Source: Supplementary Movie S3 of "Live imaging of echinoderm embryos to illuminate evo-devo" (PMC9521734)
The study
A methods paper. The authors adapt labelling, mounting and confocal imaging so that early embryos of a sea urchin and two sea stars can be filmed for many hours, with the aim of comparing cell shape and cell contacts between species.

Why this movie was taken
It is the sea urchin example of labelling by mRNA injection. One otherwise untreated Lytechinus pictus embryo, injected at the one-cell stage and held on a protamine-coated glass-bottom dish at about 16 °C, is seen in vegetal view from the 32-cell stage. Green is lck-mCitrine (cell membranes); magenta is tagged histone H2B (nuclei and chromosomes; H2B-CFP in the movie legend, H2B-RFP in the methods). Single panel, 3D rendering of confocal z-stacks (20X objective, z-step 0.91 µm). The printed clock runs from 0:48 to 7:18 (h:min), which works out at about 6 min per frame. Scale bar 15 µm.

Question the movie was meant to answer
Can individual cells and nuclei be followed over hours, and how do cell number, size, shape, contacts and arrangement change, if at all?

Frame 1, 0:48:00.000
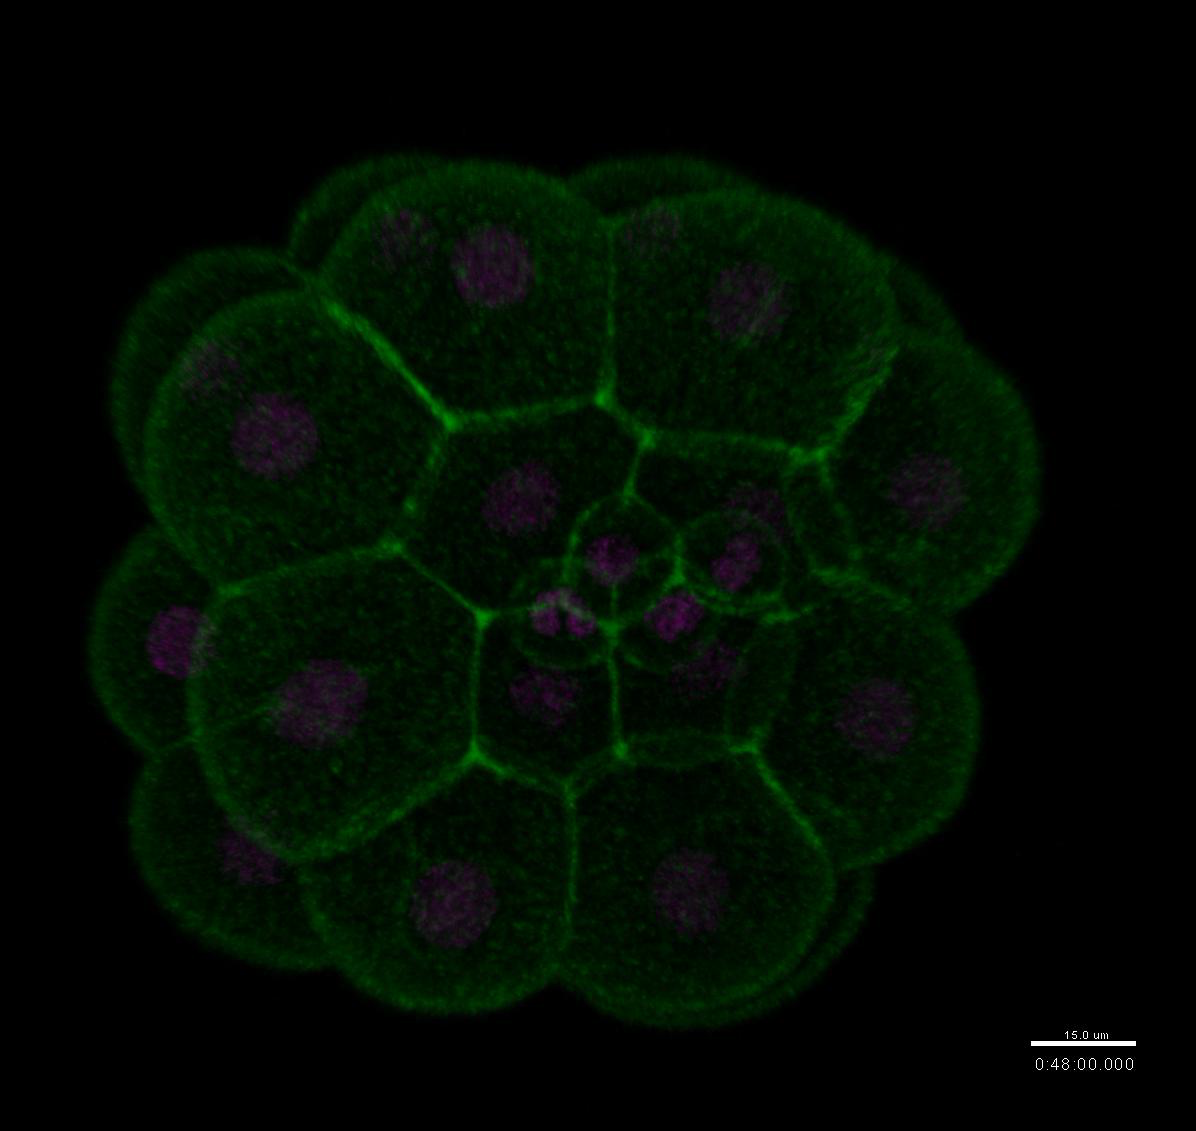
This sea urchin embryo is cleaving: it partitions the egg's cytoplasm into ever smaller cells with little or no growth, alternating rapid DNA replication and mitosis. Because the mRNA was injected at the one-cell stage, all descendants inherit it; lck-mCitrine reports their membranes and tagged H2B their chromatin.

The embryo is in the 32-cell arrangement, and its size classes record earlier unequal divisions. Four small micromeres cluster at the vegetal pole, surrounded by four large micromeres, then by eight much bigger macromere daughters; mesomere descendants show behind them. In sea urchins generally, large micromeres make the larval skeleton and signal to the neighbouring macromere lineage, while small micromeres contribute to the coelomic pouches and germline.

Most visible nuclei are round and diffuse, so these cells are in interphase. The small micromeres' H2B is denser, and some of their nuclei are lobed, probably because they left mitosis recently and chromosome-containing vesicles are still fusing. Neighbours meet along straight, bright borders, where two membranes lie together, yet their free surfaces bulge, so adhesion is not yet flattening the embryo's outline.

The movie will test whether each lineage can be followed as divisions change cell size, contacts and packing.

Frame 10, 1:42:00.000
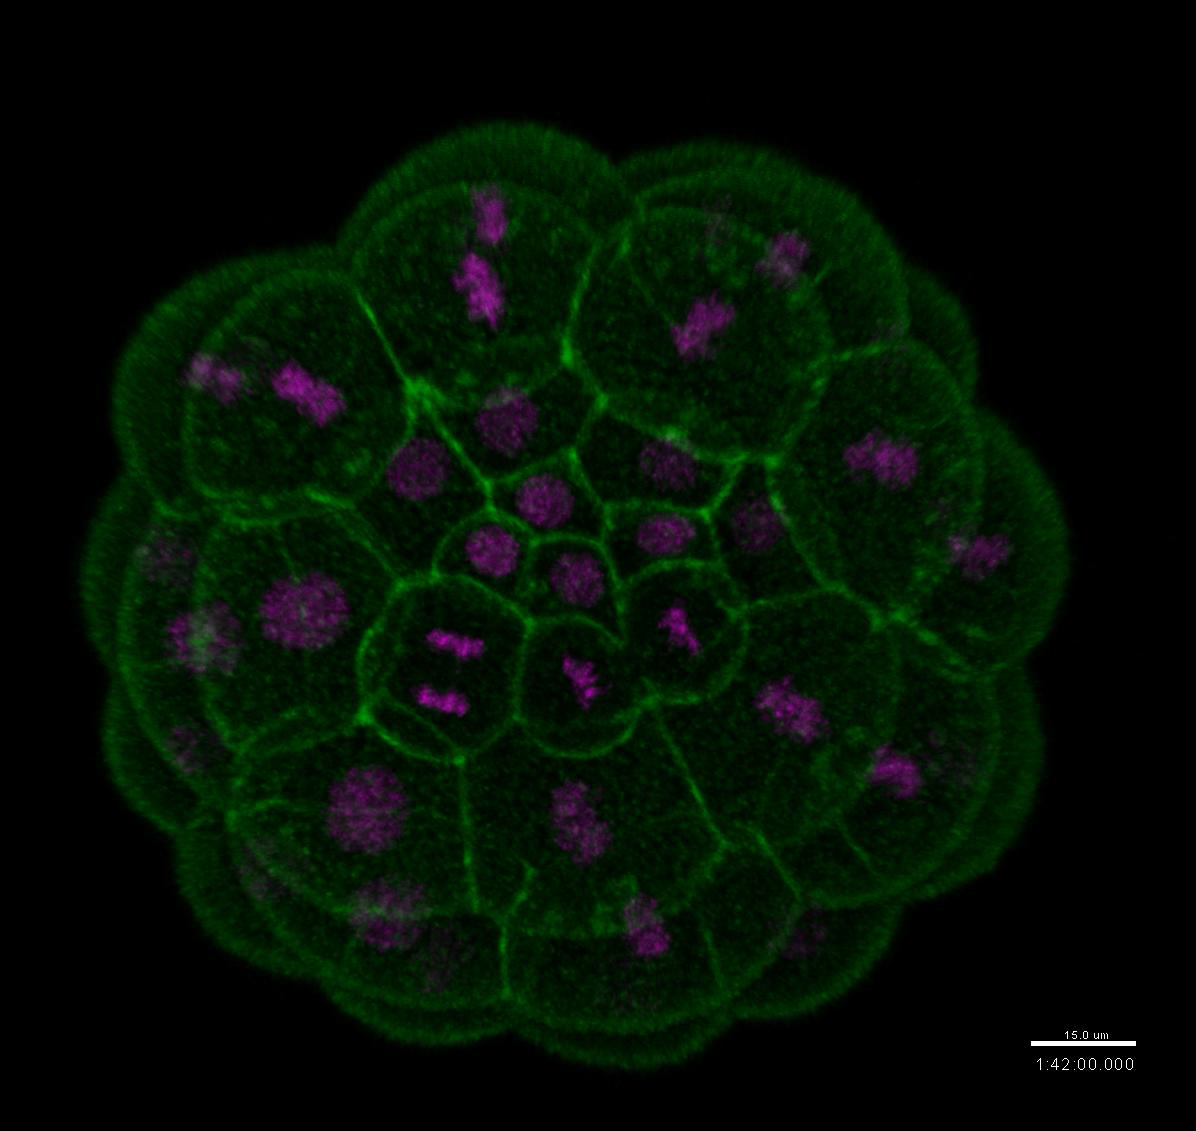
The embryo has completed a round of cleavage across most of its vegetal half, with each lineage on its own schedule. The eight macromere daughters condensed their chromosomes first, by 1:00, and by 1:12 had divided radially into an inner veg2 tier and an outer veg1 tier. Most cells in both tiers already have condensed chromosomes again, so one condensation follows the last by about 45 minutes, too short for much growth. Sister cells stay in step: the two inner cells still with round nuclei sit beside equally late sisters. Most metaphase plates now lie radially, so the spindles have probably turned about 90° and will add cells around each tier.

The large micromeres followed more slowly and unevenly. Two were dividing by 1:24; of the others, one has just separated and its neighbour is in anaphase, both rounded, probably by cortical tension.

The small micromeres have not divided. Their lobed nuclei became round by 1:00, supporting recent mitotic exit, and their long interphase fits the slow cycle known for this lineage.

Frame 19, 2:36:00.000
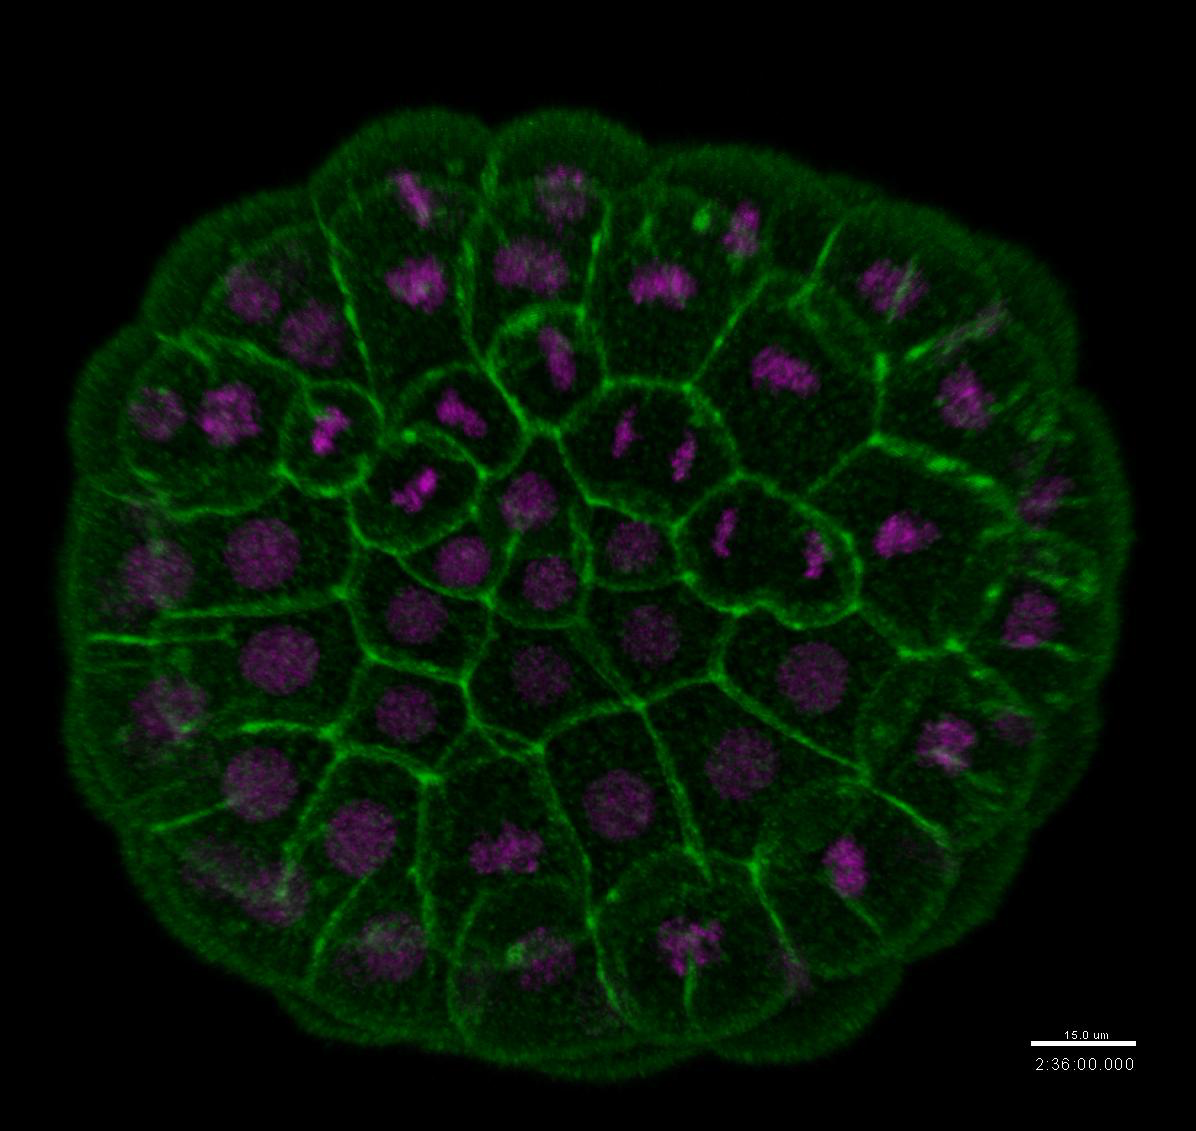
The vegetal lineages are dividing again, but their clocks are drifting apart. Both macromere tiers divided side by side around 2:00, about 48 minutes after the previous round, bringing the inner veg2 ring from eight to about sixteen cells, which supports the predicted spindle turn. By 2:12 these cells had round interphase nuclei; many are condensing again only now, more than 50 minutes after the last condensation, so the cycle is starting to lengthen. All the veg2 descendants of the two late cells remain in interphase, so delay is passed on, though a few neighbours that were not late also wait and one sister pair is now out of step.

The large micromeres made eight cells by 1:48. The four from the earlier-dividing pair re-entered mitosis at 2:18–2:24: two have divided and two are in anaphase, roughly an hour per cycle. The later four are still in interphase. The four small micromeres remain undivided after at least 95 minutes with round nuclei.

Contacts follow the cycle: cells round in mitosis, then flatten into polygons along straight borders, probably as cortical tension falls and adhesion pulls neighbours together. With smaller cells, the embryo's outline is less lobed.

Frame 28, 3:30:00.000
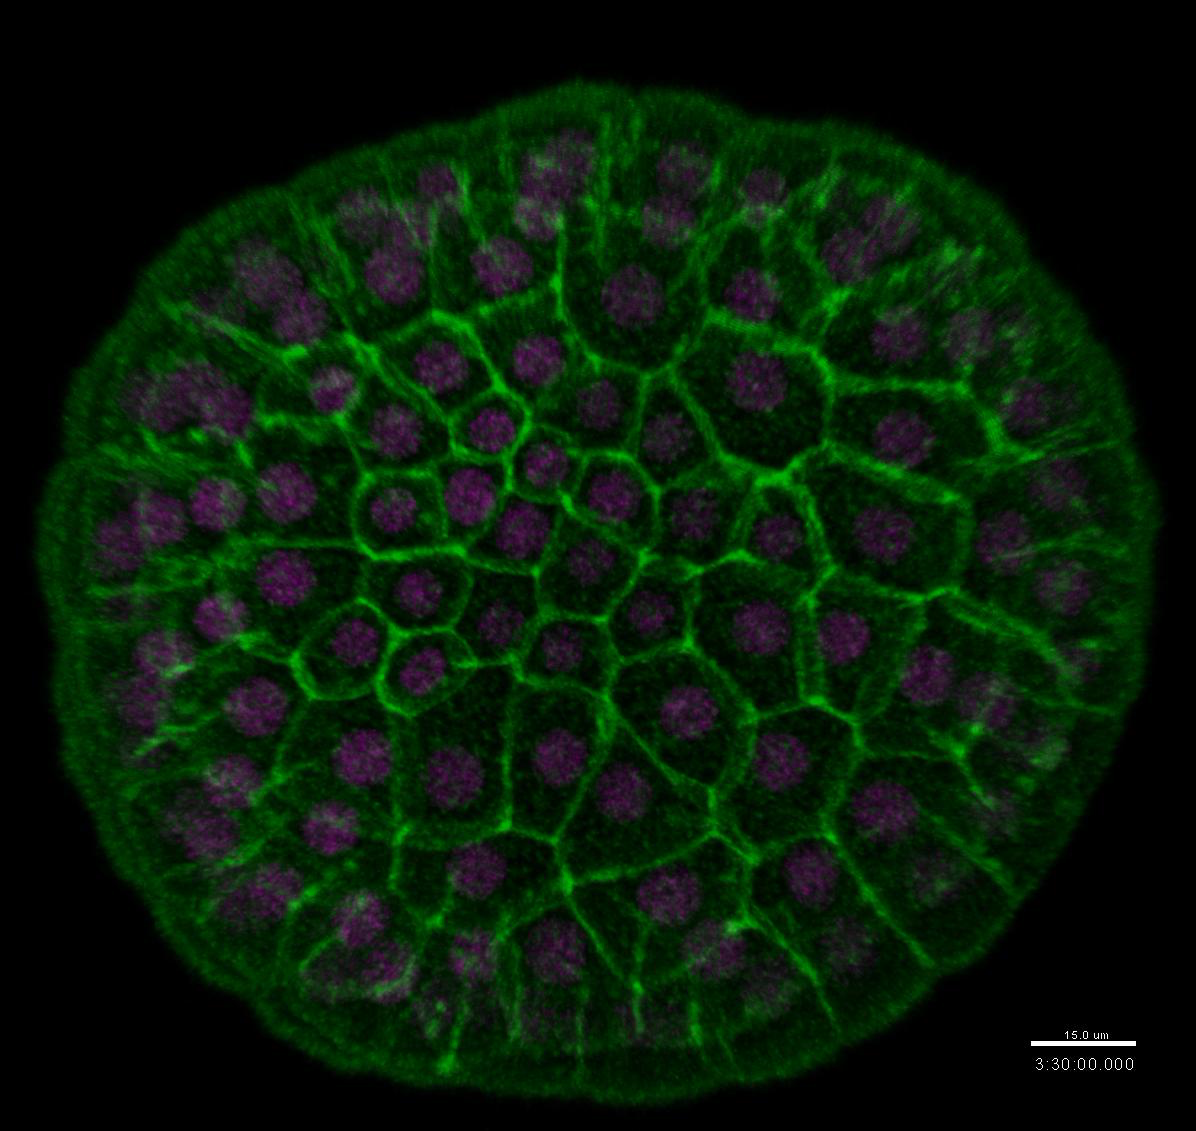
The embryo has finished another cleavage round and is settling into a blastula-like epithelial sheet, with its cell cycle slowing. Most macromere descendants divided around 2:54; the late group on one flank followed about six minutes behind, so the inherited delay persists. Division-to-division time was therefore about 54 minutes, against about 48 in the round before. No nucleus is clearly condensed now, whereas many were at a similar stage of the last cycle.

The four late large micromeres divided in pairs, around 3:00 and 3:12, giving sixteen large-micromere descendants. These late cells took about 75–90 minutes, compared with about 66 for the earlier-dividing pair, so their lag is growing. One small micromere has at last divided, reaching metaphase by 2:48 and anaphase at 3:00; its three siblings remain in interphase, making five.

The outline turned mulberry-like as cells rounded in mitosis, then became smoother than before. Straight borders and tight polygonal packing suggest strengthening adhesion, probably with maturing junctions and attachment to the hyaline layer, neither of which is labelled.

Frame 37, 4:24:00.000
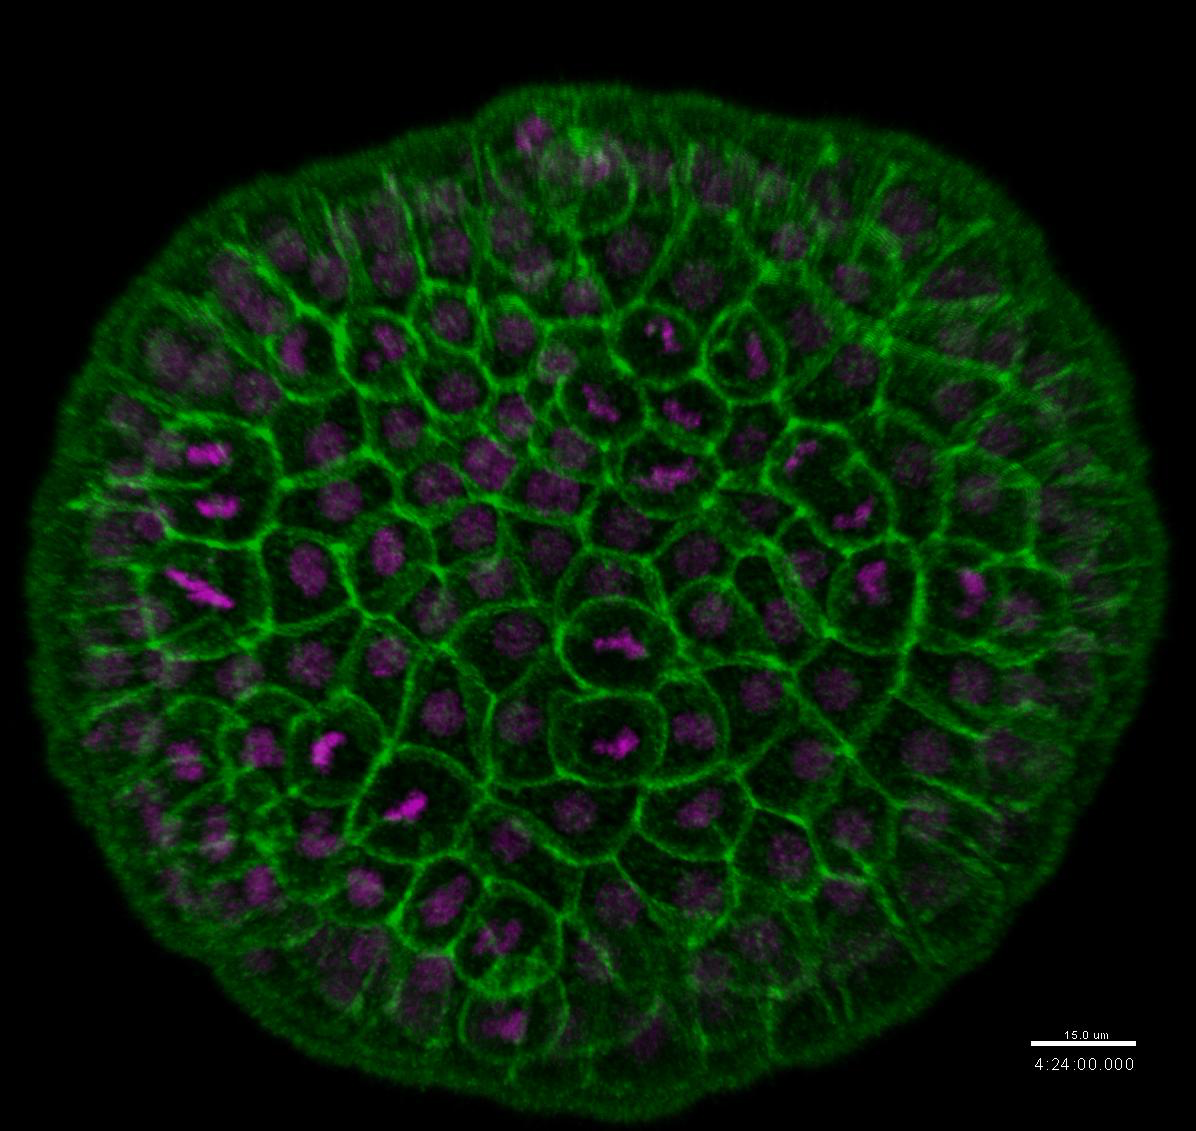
The embryo is losing cleavage synchrony as its cell cycle lengthens. The previous macromere-descendant round took roughly ten minutes, but this one is spread over more than half an hour. Cells on one flank reached metaphase by 3:48, while those opposite kept diffuse H2B until about 4:00. Most nuclei have since returned to interphase, yet scattered cells are still in metaphase or anaphase. Division-to-division time has thus gone from about 54 minutes to 60 or more, supporting the predicted slowing, probably as the rising nuclear-to-cytoplasmic ratio and early gap phases delay Cdk1 activation.

The large-micromere lineage has split by its own history. Descendants of the two that divided early joined the main wave: at least seven of those eight cells divided between about 3:54 and 4:24, 80–105 minutes after their last division. The eight descendants of the two late ones are all still in interphase. Among them, a second small micromere has now entered mitosis, after more than three hours in interphase; its two undivided siblings and the first pair of daughters have not.

Most readable spindles lie within the sheet, so daughters separate side by side and the embryo gains smaller, more tightly packed cells, with smaller nuclei, while keeping one layer.

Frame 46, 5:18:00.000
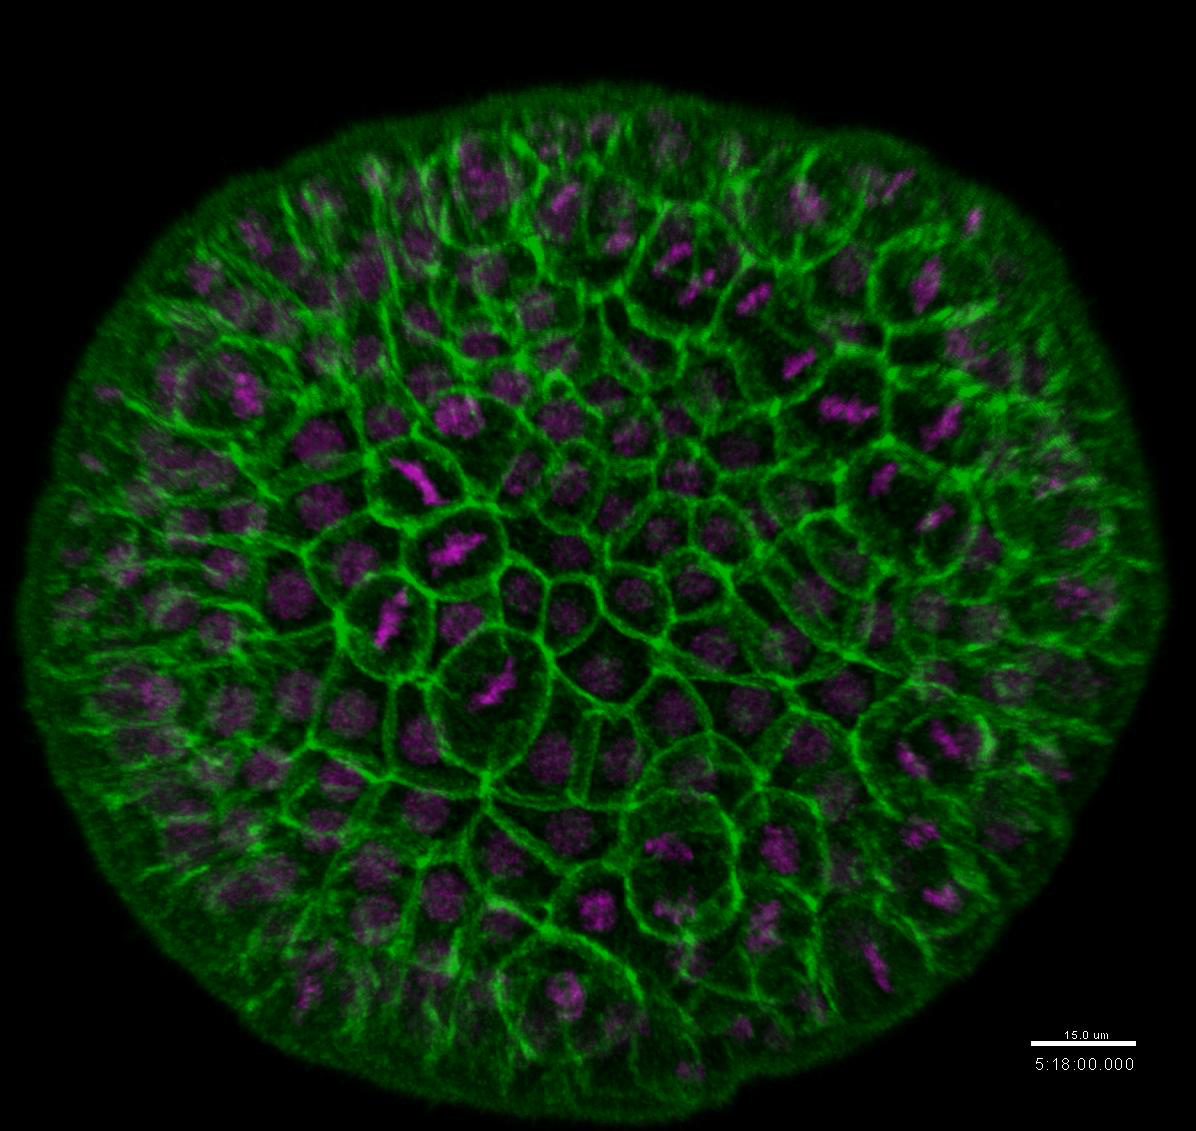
The embryo has split its divisions in time by territory, so synchrony now belongs to local groups of cells. After the last stragglers finished around 4:36–4:48, nearly all macromere descendants stayed in interphase until at least 5:00. Meanwhile the vegetal centre divided. The second small micromere reached anaphase at 4:36. At 4:48 four clear plates lay together: a third small micromere, in anaphase by 5:00, and three of the four descendants of one late large micromere, whose fourth followed at 5:00–5:06. That large-micromere group had taken about two hours. The small-micromere lineage is now seven cells, one of them still undivided.

By 5:12 the centre was mostly small interphase cells, while cells around it entered mitosis. Three now in metaphase beside it descend from the last late large micromere; the macromere descendants of the flank that led the previous round are in metaphase or anaphase, about 85–90 minutes after their last division, so the cycle has slowed further, probably through longer interphase.

Dividing cells round up well beyond their neighbours' apical widths, yet the outer surface is smoother than at 4:24. The epithelium thus seems to accommodate rounding while its lateral contacts hold. No ingression is visible.

